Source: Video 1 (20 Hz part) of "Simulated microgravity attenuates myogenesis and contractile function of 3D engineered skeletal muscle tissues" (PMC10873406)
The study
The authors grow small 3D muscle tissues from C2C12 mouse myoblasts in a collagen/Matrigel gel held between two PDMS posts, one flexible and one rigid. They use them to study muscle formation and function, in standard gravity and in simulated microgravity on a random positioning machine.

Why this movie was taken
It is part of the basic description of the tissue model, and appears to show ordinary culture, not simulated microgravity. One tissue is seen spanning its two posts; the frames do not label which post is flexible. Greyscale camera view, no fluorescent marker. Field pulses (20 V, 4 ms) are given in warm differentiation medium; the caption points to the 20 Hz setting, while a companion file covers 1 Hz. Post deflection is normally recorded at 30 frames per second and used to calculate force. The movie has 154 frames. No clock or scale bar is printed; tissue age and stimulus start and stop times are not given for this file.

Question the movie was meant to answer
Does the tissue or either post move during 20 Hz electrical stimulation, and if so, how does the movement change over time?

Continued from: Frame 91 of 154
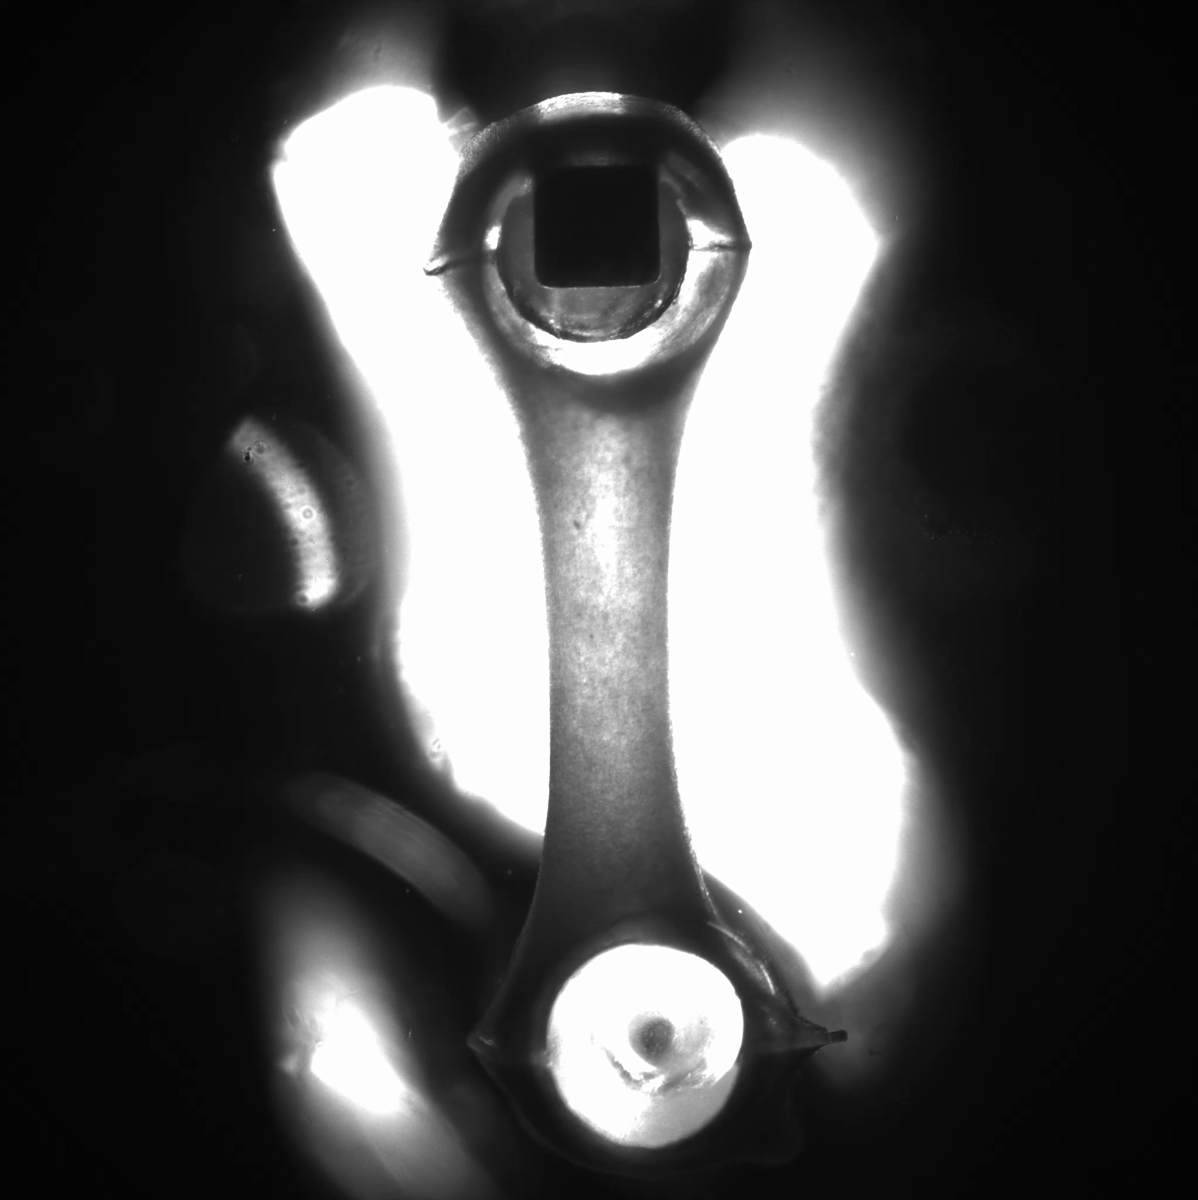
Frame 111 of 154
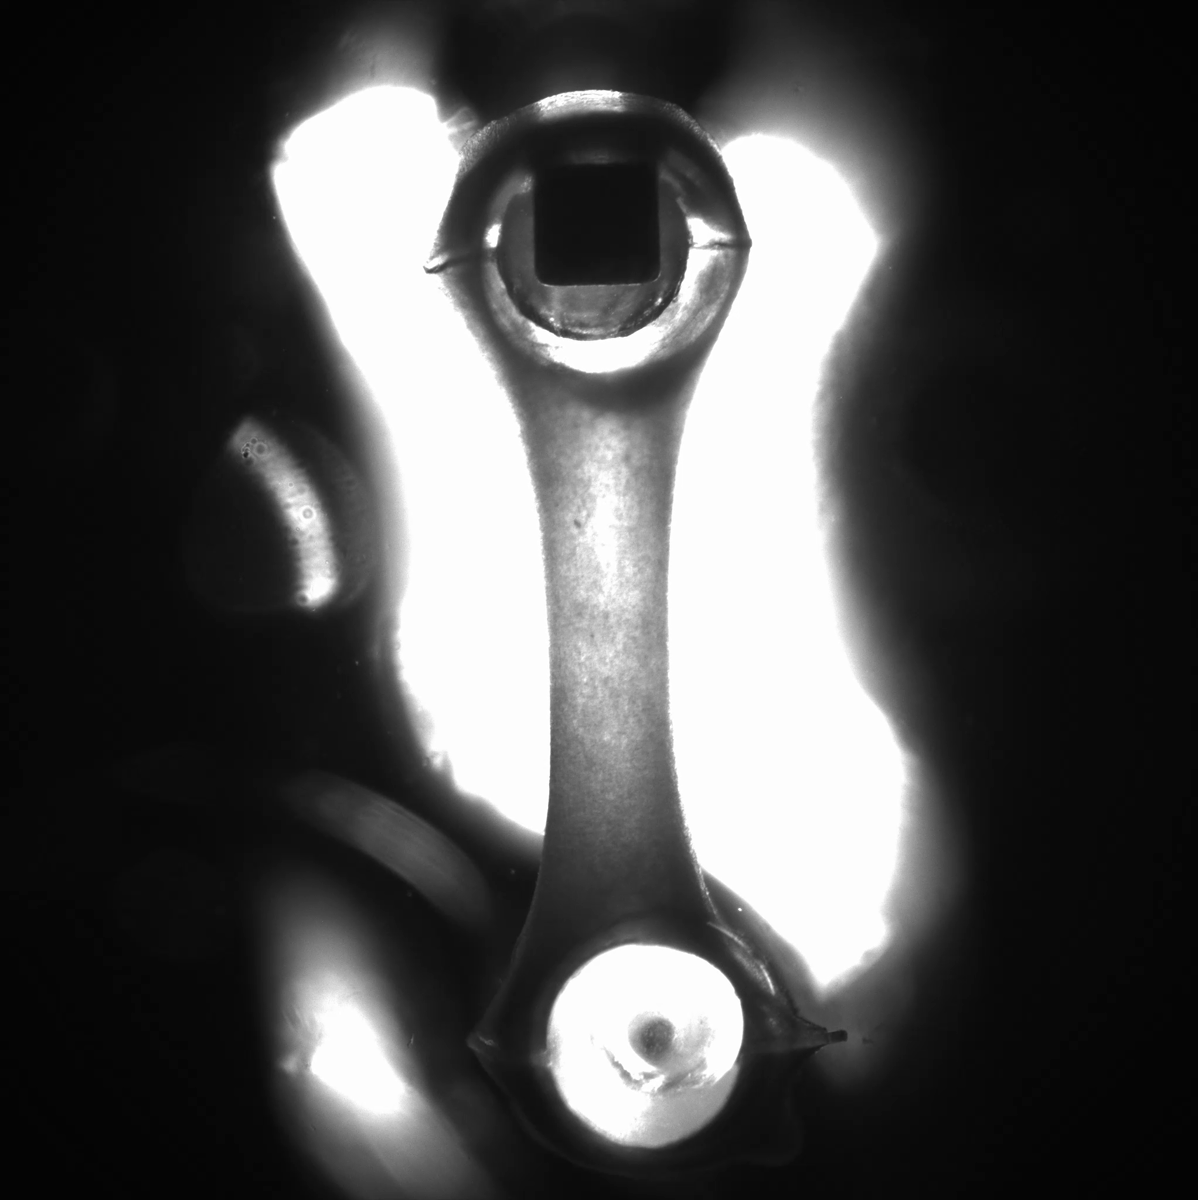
The muscle is still lengthening very slowly, and small twitches interrupt the recovery. Two more occur, around frames 97 and 107: each draws the flexible post inward by about 0.1% of the spacing and sideways by about 0.15–0.2% within about two frames, then lets go over five or six. The movement is shared along the strap and fades toward the rigid post, which leans minutely toward the tissue each time, so the tissue itself is pulling. Each twitch is only 1–2% of the tetanus, so probably few myotubes take part.

At 30 frames per second the twitches are about a third of a second apart, far slower than 20 Hz. Cultured myotubes can contract spontaneously (PMC5760720), and the mouse myotubes here may be doing the same; firing left over from the train is another possibility.

Under these twitches the post drifts outward by only about 0.25% of the spacing, leaving roughly 88% of the contraction undone about 1.3 s past the start of release. Calcium reuptake after the train would probably be largely complete, so the lingering shortening leans toward passive recovery of collagen, Matrigel and perhaps the PDMS, although the twitches show that some myotubes are still active.

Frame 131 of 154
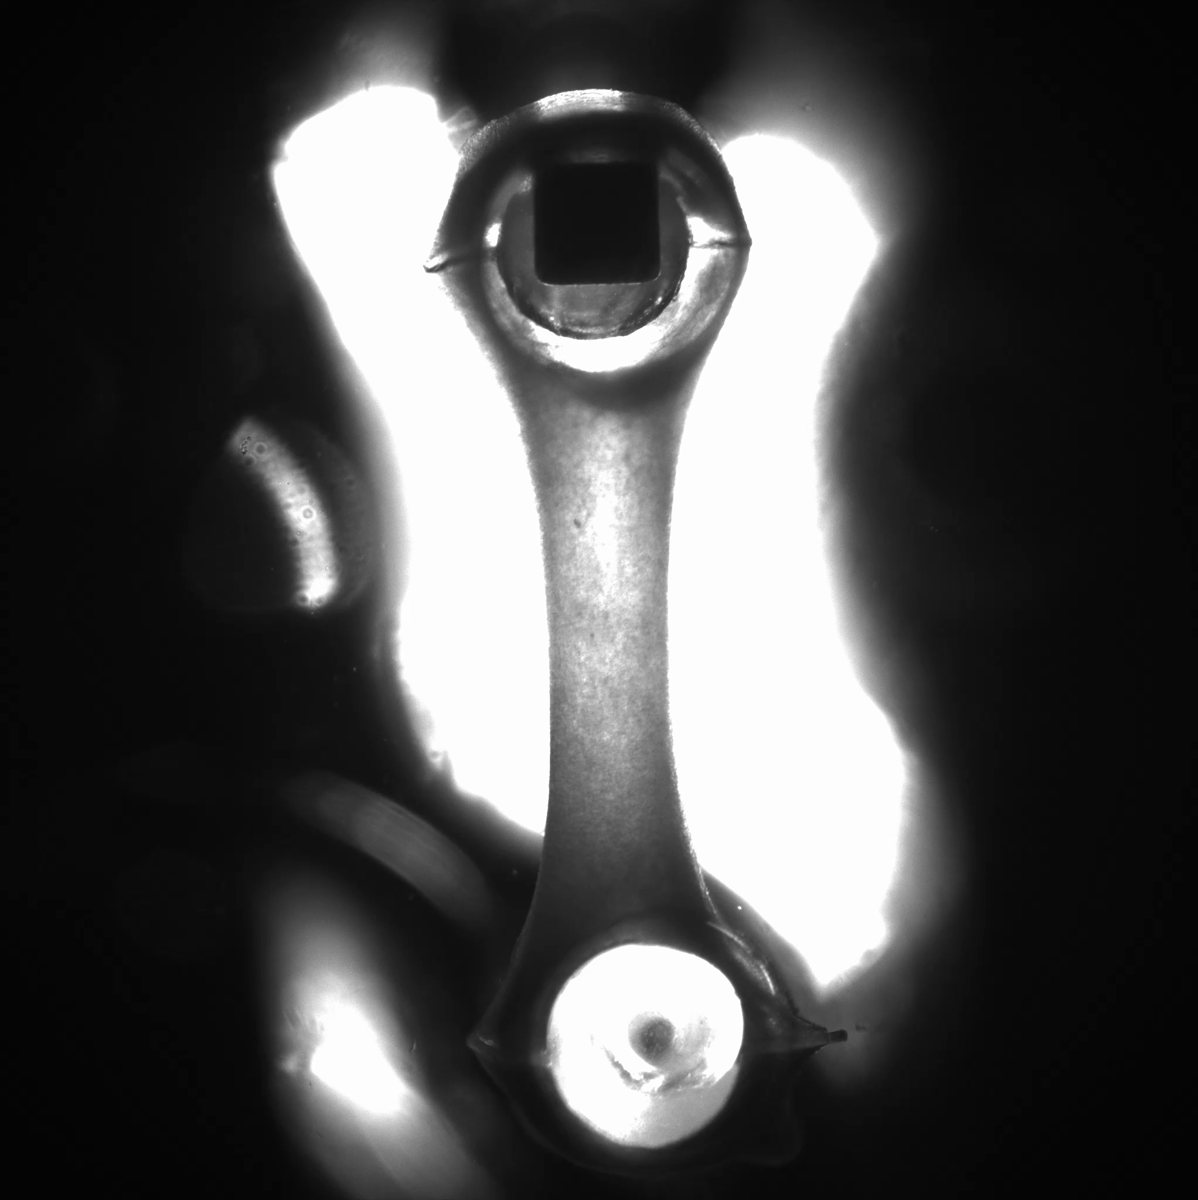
The muscle is close to its resting length, but some of its myotubes keep twitching. Two more small twitches, peaking near frames 116 and 125, draw the flexible post inward by about 0.1% of the spacing and sideways by about 0.2%, each rising in about two frames and fading over five or six. Again the rigid post leans faintly toward the tissue, so the force comes from within the strap. The interval between twitches has shortened slightly, to about nine frames or 0.3 s at 30 frames per second, a rhythm that fits repeated firing of the same myotubes better than chance disturbance. The sideways component suggests that they lie off the tissue's midline.

Beneath this, the post shifts outward by only about 0.1% of the spacing, less than over the previous, equally long interval, leaving the contraction roughly 89% undone about 2 s past the start of release. A creep that keeps slowing fits viscoelastic recovery of the collagen/Matrigel and perhaps the PDMS, although a small, fading active tension would look similar, and the twitches make some residual activity more plausible. At this rate the original spacing would not be regained within the frames left.

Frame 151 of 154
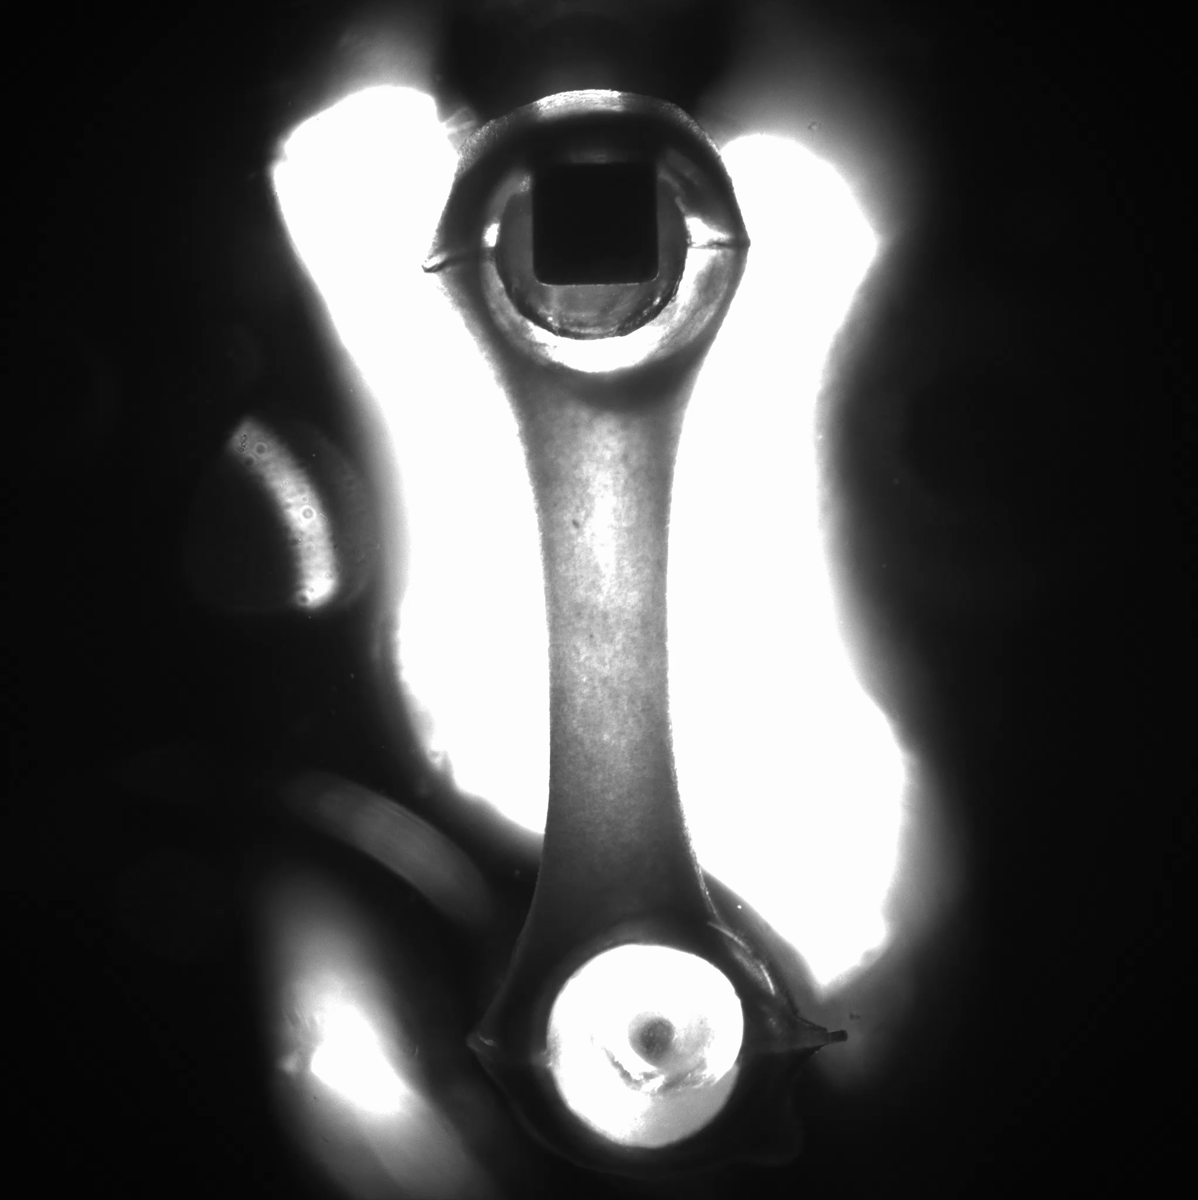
The muscle keeps up its small rhythmic twitching, and this frame catches one near its peak. Three occur in the interval, peaking near frames 134, 142 and 151, each drawing the flexible post inward by about 0.1% of the spacing and sideways by about 0.2%. The jump takes about two frames and the return five or six. The sideways swing is largest at the flexible post and dies away toward the rigid one, while the surroundings stay put and the rigid post leans faintly toward the tissue. Slow drift of the medium would not produce this fast, repeated pull on both anchors.

At 30 frames per second the rhythm is now about 3.5 per second. That is well below 20 Hz, so these are more likely spontaneous or train-triggered contractions of a few myotubes than responses to the pulses, though no stimulus record can prove it.

Between twitches the spacing widens by less than 0.1%, leaving the contraction roughly 90% undone about 2.6 s past the start of release. The last 0.6–0.7% of shortening could be very slow matrix or PDMS recovery, a trace of active tension, or a lasting small change in tissue length; with three frames left, the movie cannot decide.

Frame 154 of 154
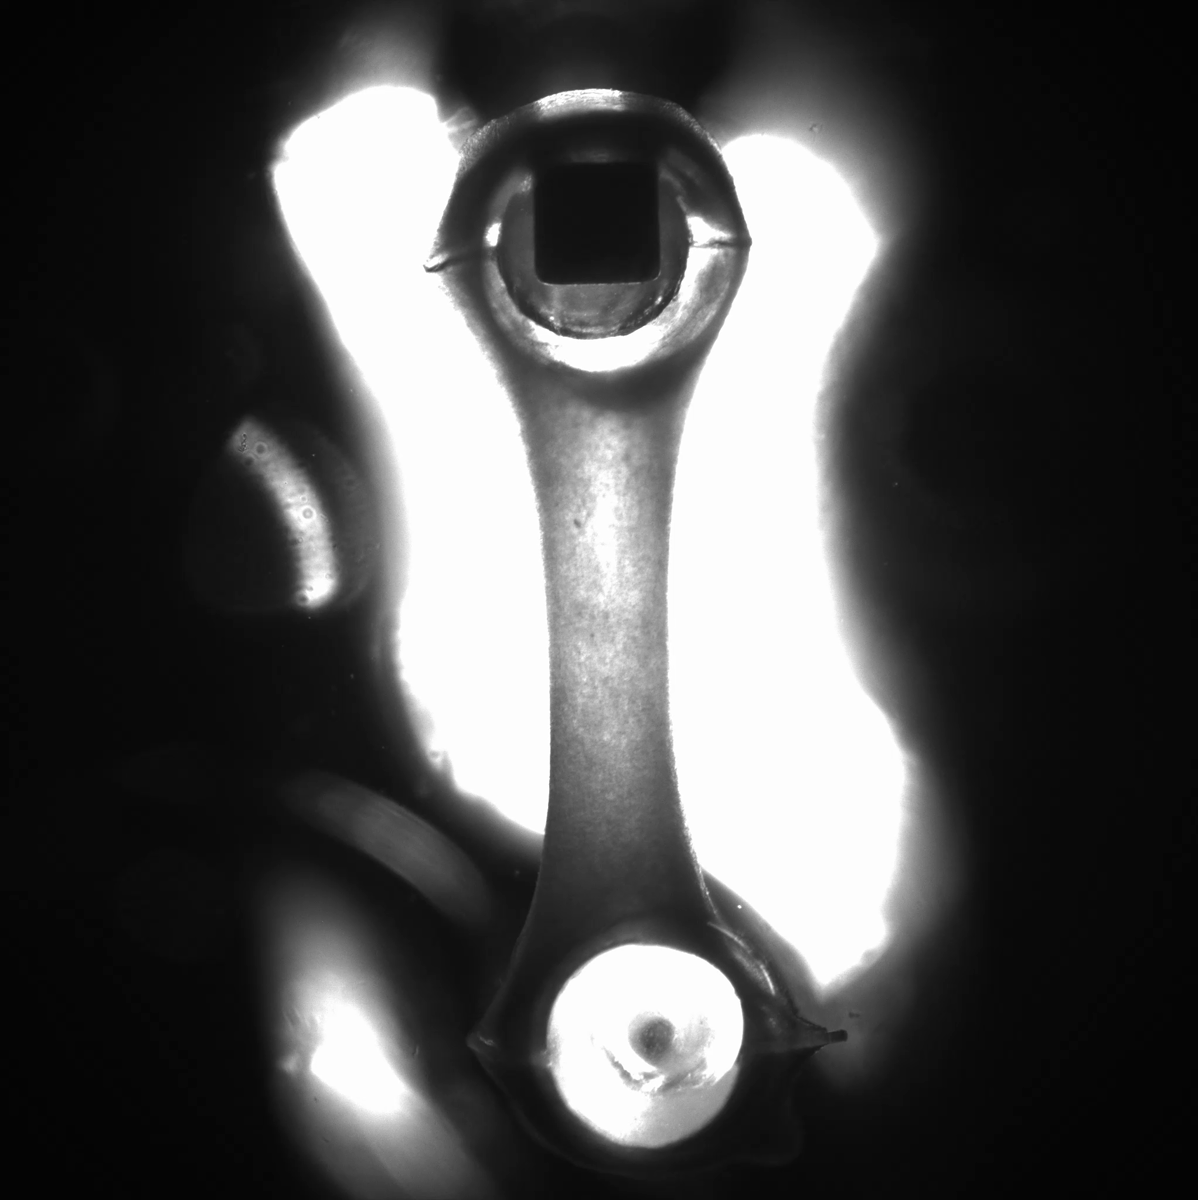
The muscle ends the movie relaxing from one of its small twitches. Over the last three frames the flexible post moves outward by about 0.1% of the spacing and swings back sideways by about 0.2%, returning close to where it sat before the twitch. The tissue is intact and both collars are still seated.

Across the movie, the tissue made one large contraction, borne almost entirely by the flexible post, followed by eight small twitches. If the file runs at 30 frames per second, force rose to about 90% within roughly a third of a second and crept to its maximum over the next half second. It held with only a trace of fading, without visible ripple, until about 1.9 s after it began, then fell mostly within about 0.2 s before a slow creep. That course fits twitches fusing at 20 Hz into a tetanus, with calcium probably kept high until the pulses stopped, although their timing is inferred from the movement. The small twitches, at about three per second, began roughly 0.4 s after release and probably reflect a few myotubes firing on their own. The last 0.6–0.7% of shortening remains unexplained.

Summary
C2C12 myotubes in the strap pull on both PDMS posts, and the flexible post reports their force by bending; the rigid post leans inward only about 2% as much. Times assume 30 frames per second, which the companion 1 Hz file supports: its large twitches come 31–32 frames apart. The tissue was still until about 0.5 s (frame 15), then shortened without visible reversal. The flexible post covered about 90% of its travel by frame 26 and crept to its maximum by about 1.3–1.5 s (frames 40–45), at 6.6% less post spacing. The hold lasted to about 2.4 s (frame 72), with no measurable ripple and a fade of only 1–2%.

Relaxation then began abruptly: most of the recoil took about 0.2 s and was followed by slow creep. From about 2.9 s (frame 86) the tissue also made eight small twitches, about three per second. At 5.1 s it was intact and still shortened by about 0.6–0.7% of the spacing, with roughly 90% of the contraction undone.

In skeletal muscle, closely spaced pulses keep calcium high and cross-bridges cycling until SERCA clears the calcium. That mechanism fits here, but calcium was not imaged.

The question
Yes. The tissue and the flexible post move, and the rigid post barely gives. The muscle makes one large contraction: rapid then slowing shortening (frames 16 to about 40), a steady hold (to frame 72), fast release (73 to about 79), then creep with small twitches superimposed.

The movie answers the movement question clearly. It answers only partly how that movement relates to the pulses, because stimulus start and stop are inferred from the motion. Frames at 30 per second could also miss a small ripple, although large separate twitches should have shown. A fused, tetanus-like contraction is the best reading: in the companion file what appears to be the same tissue takes about 0.2–0.27 s to half-relax from a single twitch, much longer than the 50 ms between 20 Hz pulses, and here it bends the post about 1.8 times as far as one twitch does. Absolute force cannot be given without post stiffness and scale.

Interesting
First, the small twitches after the tetanus each bend the flexible post inward by about 0.1% of the spacing and sideways by about 0.2%, rising in two frames and fading over five or six. The rigid post leans toward the tissue at the same moments, so the pull is internal. Similar events appear between the large twitches in the companion file, out of step with its 1 Hz rhythm. A few off-centre myotubes firing spontaneously is the likeliest cause. Confidence is high that the events are real, moderate about the cause. A long unstimulated recording, calcium imaging and a sodium-channel blocker would test it.

Second, shortening is uneven: at the plateau, texture in the strap moves as if it shortens by roughly 15% near the flexible post but only about 5% between mid-length and the rigid collar. Myotubes there could be denser or better aligned, or the matrix softer. Confidence is moderate, because a tilting post can mislead and the texture is harder to follow near it. Embedded beads, then staining for myosin and sarcomeres, would test it. The strap's waist widens by nearly 4% at the same time and narrows again on release, about what constant volume would require.

Third, the small shortening left at the end could be matrix or PDMS viscoelasticity, or lingering active tension. Confidence is high that it exists, low about its cause. Longer recordings, repeated trains and a myosin inhibitor such as blebbistatin would help separate these.

